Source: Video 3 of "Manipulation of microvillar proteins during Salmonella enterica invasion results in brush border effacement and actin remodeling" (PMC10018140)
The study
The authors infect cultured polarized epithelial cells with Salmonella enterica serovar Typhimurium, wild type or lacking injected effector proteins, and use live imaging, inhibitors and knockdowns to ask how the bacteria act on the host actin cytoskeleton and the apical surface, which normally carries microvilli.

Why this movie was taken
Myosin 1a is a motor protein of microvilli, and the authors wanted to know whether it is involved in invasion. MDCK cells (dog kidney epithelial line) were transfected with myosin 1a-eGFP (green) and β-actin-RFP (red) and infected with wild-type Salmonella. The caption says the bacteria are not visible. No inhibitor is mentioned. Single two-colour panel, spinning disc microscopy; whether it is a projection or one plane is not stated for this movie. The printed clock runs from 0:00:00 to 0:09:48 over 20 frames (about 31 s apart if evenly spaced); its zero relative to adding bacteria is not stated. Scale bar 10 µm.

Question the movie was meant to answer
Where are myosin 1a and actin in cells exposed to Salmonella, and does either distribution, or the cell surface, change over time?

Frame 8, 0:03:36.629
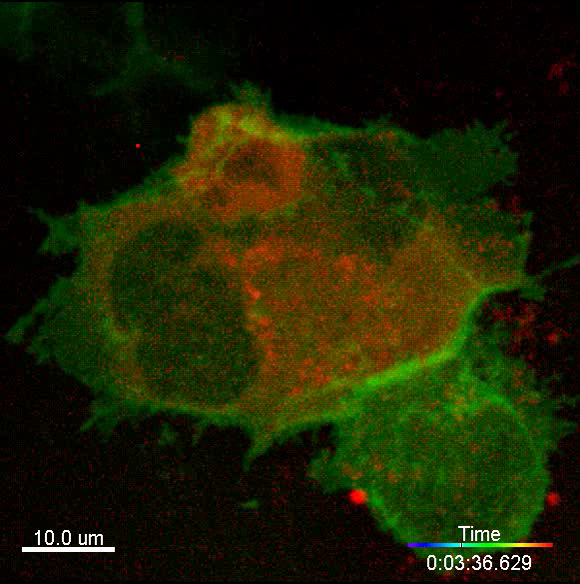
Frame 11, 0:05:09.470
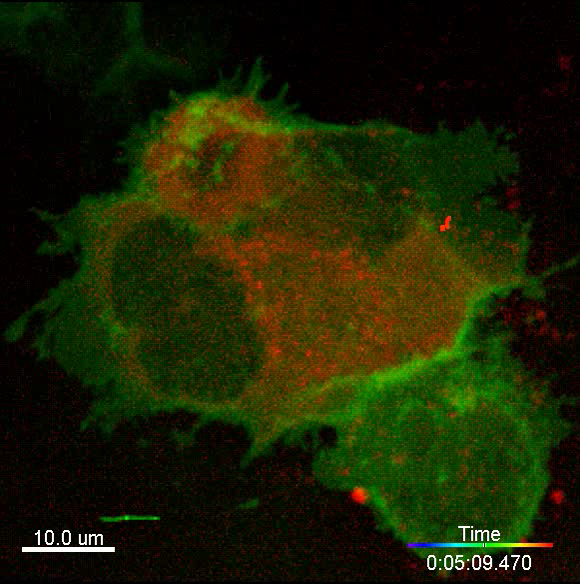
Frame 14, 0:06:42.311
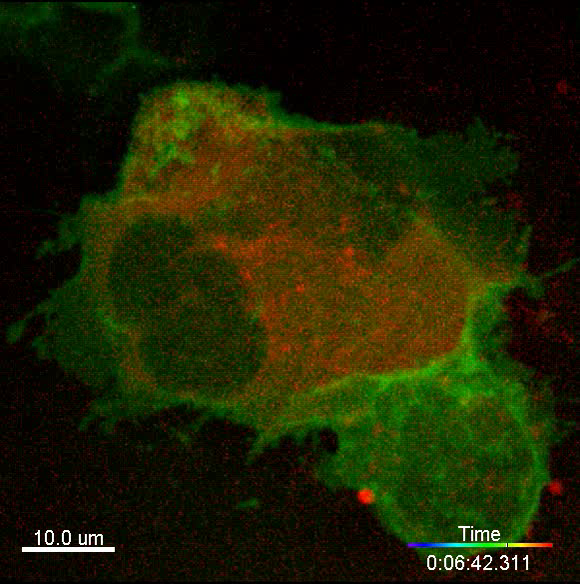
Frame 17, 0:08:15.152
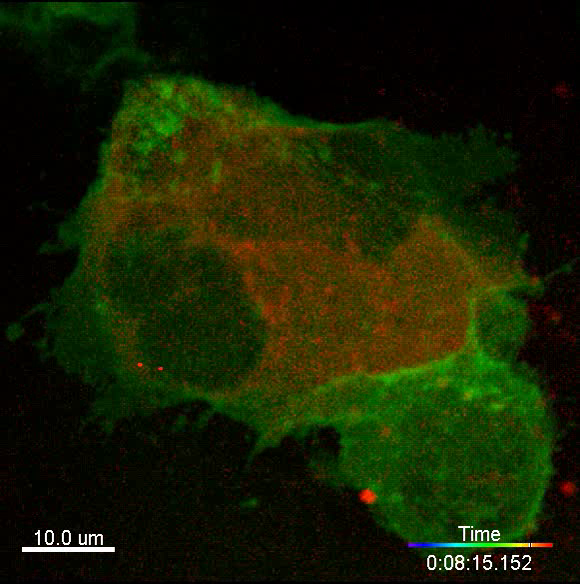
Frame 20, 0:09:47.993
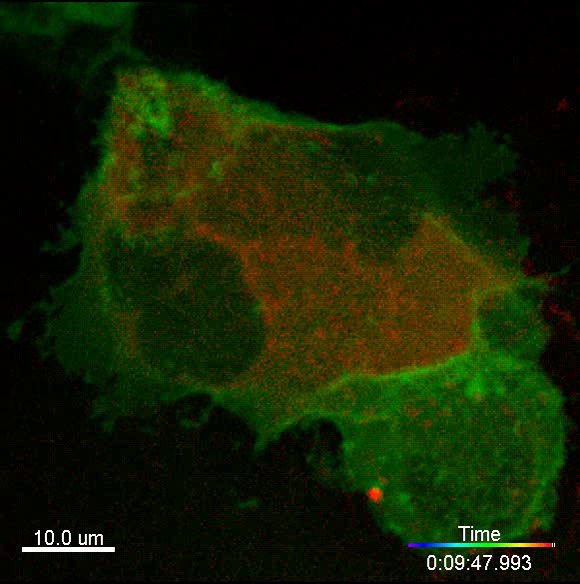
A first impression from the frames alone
A rod about 2 µm long, carrying myosin 1a, stays in one place while the ring dissolves and the corner advances around it. Frames: a myosin 1a strand appears in the actin-poor cleft at about 4:07. A rod or strand remains within roughly half a micron of that position to the end, while surrounding actin disperses and the free edge moves several microns. The notes record a strand, then a rod, but not that they share a fixed site. Inference: a simple ruffle fold should move with its ruffle, so this may be anchored, for example a substrate-attached fold, a tubular invagination or a membrane sleeve. Its size and shape are also compatible with membrane around an unseen Salmonella (established: rods roughly 2 µm or longer and under about 1 µm wide). The bacterial reading is a guess because no bacterium is visible.

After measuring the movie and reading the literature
Stationary rod marks the cell's old edge
In one cell, a short myosin 1a rod that seems to appear inside a Salmonella-type actin ruffle sits where the cell's own border was in the first frames, and it stays there while the cell spreads about 12 µm beyond it, so it is more likely a leftover piece of the old border than a coated bacterium.

This is one rod in one cell. The tests that would settle its identity (depth, a junction or membrane marker, labelled bacteria, a second cell) cannot be run on this movie, and no other movie of the paper carries myosin 1a.

The first reader saw a myosin 1a rod stay put while the actin ring around it dissolved and the corner moved on. That is correct. In 11 of 11 frames from frame 10 its centre stays within about 0.3 µm, while the free edge at that level moves 4.3 µm. It is bright in myosin 1a with no matching actin, and drift is too small to matter.

What changes is its history. The reader dated it to 4:07, inside the ring's hollow. A myosin 1a ridge lies at the same place, within 0.4 µm, in 20 of 20 frames. In frames 1-4 that ridge is the border of the cell. At frames 5-8 the outer edge splits away and a line stays behind. The rod begins as part of a strand nearly 7 µm long and shortens to 2-3 µm. The most likely reading is that the rod is a leftover piece of the old border.

I tested this against chance. At two of three thresholds, 5 of 7 and 5 of 6 late stationary objects lie on the old border, which covers 19% of the area; at the lowest threshold only 2 of 7 centres do. Divided into 14 pieces, the old border is clearly retained in only 5. So it survives in patches, of which the rod is the clearest. The fainter left-hand line is also slightly rotated, and one bright object lies well away from the border.

The main weakness is frames 5-7, when the ring's own rim reaches the same spot and the shape match is poor. A stranded piece of rim could contribute. The bacterial sleeve is disfavoured, because the site was occupied before the hollow reached it and the length changes, but it is not excluded.

Why the patch stays is untested. A dim neighbour abuts this side and the corner advances across its area, so a lateral contact passed by a spreading lamella would fit; a substrate attachment would look the same.

The paper reports myosin 1a on ruffle ridges; Figure 6D stops at 4:00 and does not mark the rod. Keeping an old junction while a lamella passes is known in endothelium (PMC6119192), and MDCK cells extend cryptic lamellipodia (PMC8784505). I found no report of myosin 1a on such a remnant, but searches were limited. The result is real, mostly ordinary, and of low interest.

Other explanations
(a) A piece of the ruffle ring's own rim, stranded when the ring dissolved (0.17). For: the rim, at x=234-241 in frames 1-4, merges towards x=216 by frames 5-7, and the frame 8-9 strand outlines the hollow. Against: a ridge already lay at x=214-216 in frames 1-4, and other late stationary objects also lie on the old border. Both may contribute. 
(b) A plasma-membrane tubule or deep invagination (0.06). For: such tubules feed Salmonella ruffles (PMC11006906). Against: coincidence with the old border. No membrane or fluid marker, so untested. 
(c) Host membrane around an unseen Salmonella (0.05). For: final length 2.3-2.9 µm; bacteria sit in ruffle hollows in Movie 5. Against: it starts as part of a 6.8 µm strand and changes length, and the site was occupied before the hollow reached it. Bacteria are not visible, so not excluded. 
(d) Noise, drift or compression (<0.02). Against: contrast in 11 of 11 frames; drift far smaller than edge movement. 
(e) Different strands passing through one site: excluded for frames 10-20 by the continuous kymograph; not fully excluded between frames 6 and 8.

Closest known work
Nearest: PMC6119192 (passages opened). Endothelial junction-based lamellipodia extend over a neighbour while the old junction is kept, giving proximal and distal lines. Same: an old border kept while a lamella passes it. Differs: endothelium in zebrafish, ZO1/VE-cadherin/F-actin, no infection; the old junction is later pulled forward, here it stays put. 
PMC8784505 (passages opened): MDCK cells send cryptic lamellipodia beneath the cell ahead while keeping apical junctions. Same cell line and geometry; no myosin 1a, no fixed remnant in the passages read. 
PMC11006906 (passages opened): RAB10 plasma-membrane tubules feed Salmonella ruffles. Same: membrane structures and invasion; differs: no border remnant or myosin 1a in the passages read. 
PMC10018140 (source, passages opened): myosin 1a on ruffle ridges; no rod. 
What is left as new: only that a fixed patch in the wake of one ruffle-driven advance is rich in myosin 1a without matching actin (n=1).

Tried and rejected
Drift from isolated debris and the dim neighbour failed or jumped, so two lamella regions were used. A fixed-shape offset profile for the left line was weak (rank 0.86-0.93); a line search allowing rotation finds it. Template matching of the late rod to frames 1-7 gives only 0.41-0.65. A bin-by-bin test found the old border clearly retained in only 5 of 14 bins, so retention of the whole border was rejected in favour of patches. Object coincidence depends on threshold: 2 of 7, 5 of 7 and 5 of 6 centres on the border. Red enrichment of the rod was not found. The other large advance in this movie, at the right near the lower cell, was not analysed for a remnant.

